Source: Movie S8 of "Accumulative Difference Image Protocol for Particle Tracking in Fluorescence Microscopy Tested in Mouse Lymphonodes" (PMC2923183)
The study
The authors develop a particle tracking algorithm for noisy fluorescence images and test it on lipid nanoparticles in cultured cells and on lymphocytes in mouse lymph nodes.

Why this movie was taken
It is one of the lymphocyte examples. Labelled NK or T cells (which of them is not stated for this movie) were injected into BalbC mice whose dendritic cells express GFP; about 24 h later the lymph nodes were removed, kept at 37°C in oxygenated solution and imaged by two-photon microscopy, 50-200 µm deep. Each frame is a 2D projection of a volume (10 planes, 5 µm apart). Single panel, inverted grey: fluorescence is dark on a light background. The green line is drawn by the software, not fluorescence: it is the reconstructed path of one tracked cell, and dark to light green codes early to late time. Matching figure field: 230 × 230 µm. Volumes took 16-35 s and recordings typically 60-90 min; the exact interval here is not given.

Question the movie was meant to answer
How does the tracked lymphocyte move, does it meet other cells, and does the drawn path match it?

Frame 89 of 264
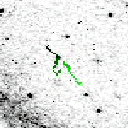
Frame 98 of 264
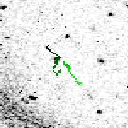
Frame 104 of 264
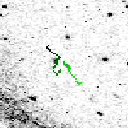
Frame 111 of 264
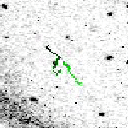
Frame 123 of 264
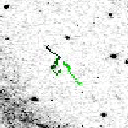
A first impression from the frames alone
A straight-running lymphocyte stalls near a second labelled cell, then turns back after that cell disappears. Seen: the far-side cell runs about 34 µm fairly straight (about frames 83-123) toward a second cell that becomes visible at the field edge around frame 104. It slows about 19 µm from that cell (centre to centre) and stays within a few µm from about 128 to 184. The edge cell is visible through about 180 and absent by 188. The far-side cell then crawls back about 13 µm by 210. My notes described the stall and the return but not their timing relative to this neighbour. Inference: both cells may have engaged the same unlabelled or dendritic partner in the gap, or a short-range cue from the edge cell may have held the runner. The gap is about two cell diameters, so direct body contact is not shown. Chance timing at a field edge remains a strong alternative.

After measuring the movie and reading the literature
Lymphocyte pauses and turns back, probably by chance
A lymphocyte in a mouse lymph node runs about 35 µm, pauses for some 60 frames roughly 20 µm from another labelled cell and then crawls back; the other cell slides out of the picture, 5 of 9 tracked pauses had no labelled cell within 20 µm, and nothing shows that one cell affects the other.

The cause of this turn could not be tested: the dendritic-cell channel and depth planes are not in the files, and I did not run a randomised-neighbour test. What is seen is one event in one cell.

A lymphocyte on the right of the field comes into focus around frames 77-90, runs 35 µm to the right by frame 123, stays almost fixed from 128 to 184, and crawls 16 µm back by 212, nearly along its own line. A second labelled cell enters at the right edge around frames 100-104 and stays 18-21 µm away during most of the stall. It does not vanish: its lit pixel columns are lost from the left until only the last is lit at frame 184, so it slides out of the crop. The paper's Fig 7A draws, without comment, tracks where both cells should be, the second continuing outside this crop; matching them is my inference.

Does the neighbour matter? In S7, S8, S9 and S13, five of nine run-then-stall events had no labelled cell within 20 µm. Of two near-complete reversals, one is this runner; the other, in the same movie, had its nearest labelled neighbour 34-40 µm away while stalled. Cells near others were not slower.

Some measurements point the other way. Four of nine stalls had a neighbour within 20 µm, against 17% of all track samples within 22 µm; the measures differ and favour a high stall figure, but the excess is there. Of three such stalls that ended, two ended after a neighbour moved beyond 20 µm, including one in S13. The samples are few, two-dimensional and mostly from one recording. A neighbour effect is therefore unproven, not excluded.

I also found a faint stationary patch about 5 µm from the stall centre, visible before the runner arrives, with faint signal afterwards about where tissue drift predicts. It might be a dendritic cell leaking into this channel, or a dim deep cell. But 8-11% of random positions lie on signal that strong, and the runner's tail may add to the later signal. It is a lead only, and it is not in the gap where a shared partner would sit. The runner's dimming suggests movement in depth too.

The nearest known result is that T cells pause spontaneously, even without outside contacts (PMC5747518); node T cells also search with persistent runs and site-dependent behaviour (PMC4798282). What is left as new is an anecdote. The observation stands; the neighbour interpretation is not supported. I put an ordinary pause with chance timing at about 65%.

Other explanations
1. The runner was held by a fixed local structure at the stall site, such as a dendritic cell seen through channel cross-talk or a dim or deep labelled cell; about 17%. For: a faint patch within 5 µm of the stall centre, present before arrival and apparently after departure, moving with the tissue; 1 of 1 stall examined this way. Against: found after the fact, 8-11% of random positions match, no GFP or depth data, and the later signal may partly be the runner's tail. 2. The edge cell held the runner directly or through a shared partner; about 12%. For: 18-21 µm spacing, near-simultaneous exits, 4 of 9 stalls near a neighbour against a 17% base rate, and 2 of 3 such stalls ending after a neighbour moved off. The S13 cell near (79,25) is the partial repeat: its first neighbour (12-16 µm) was lost at 185 and it stayed, but a second came to 4-10 µm at 202-214 and was 27-37 µm off at 238-250, with the cell leaving at about 244. Against: no slowing near neighbours, a matched reversal without one, a gap of about two cell diameters, and the only patch found near the stall lies on the far side of the runner, not in the gap. 3. Mainly a depth or projection effect (a climb along z seen as a stop, or two overlapping cells swapping identity); about 6%. For: blurred arrival and later dimming. Against: the kymograph is continuous. Tissue drift cannot explain it: it is at most about 0.05 px/frame and vertical, while run and return are mainly horizontal.

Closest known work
Nearest: PMC5747518 (opened by passages): T cells pause spontaneously with Ca2+ signals in vivo, and in confined channels without extrinsic cell contacts. Same: pausing needs no neighbour. Differs: Ca2+ measured, many cells, known T cells; here the cell type is not stated. Left as new: only this single anecdote, a reversal beside a labelled cell and over a faint patch, with no demonstrated cause. PMC4798282 (opened by passages): node T cells follow persistent walks and move differently in 'hotspots'. Same: runs and site-dependent slow search. Differs: population statistics. PMC5009809 (opened by passages): NK-DC contacts in nodes judged by distance, speed and confinement; mostly touch-and-go at rest, some over 900 s after LPS. Same: confinement beside a partner. Differs: the DCs are imaged. PMC4865483 (opened by passages): review of stromal and DC control of T cell motility. PMC2700268 and PMC10672806 were seen in search results only.

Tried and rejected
Searched for an overlapping movie showing what lies beyond the right edge: the method found S12-S13 overlap (r = 0.99, positive control) and a 3-row S8-S13 overlap (r = 1.0) at the top of S8, but nothing covering the right side. An earlier correlation of bright spots gave unreliable offsets and was dropped. Frame duplication: none. Drift: measured on the immobile cell; capsule correlation gave 0 px but was dominated by an illumination gradient and fixed pattern, so uninformative, and drift rests on one cell plus the patches. Bleaching alone: the immobile cell dims less than the runner. Patch at the site: 8-11% by random placement, not claimed as shown. Not run: randomised neighbour positions, and the patch test at other stall sites.

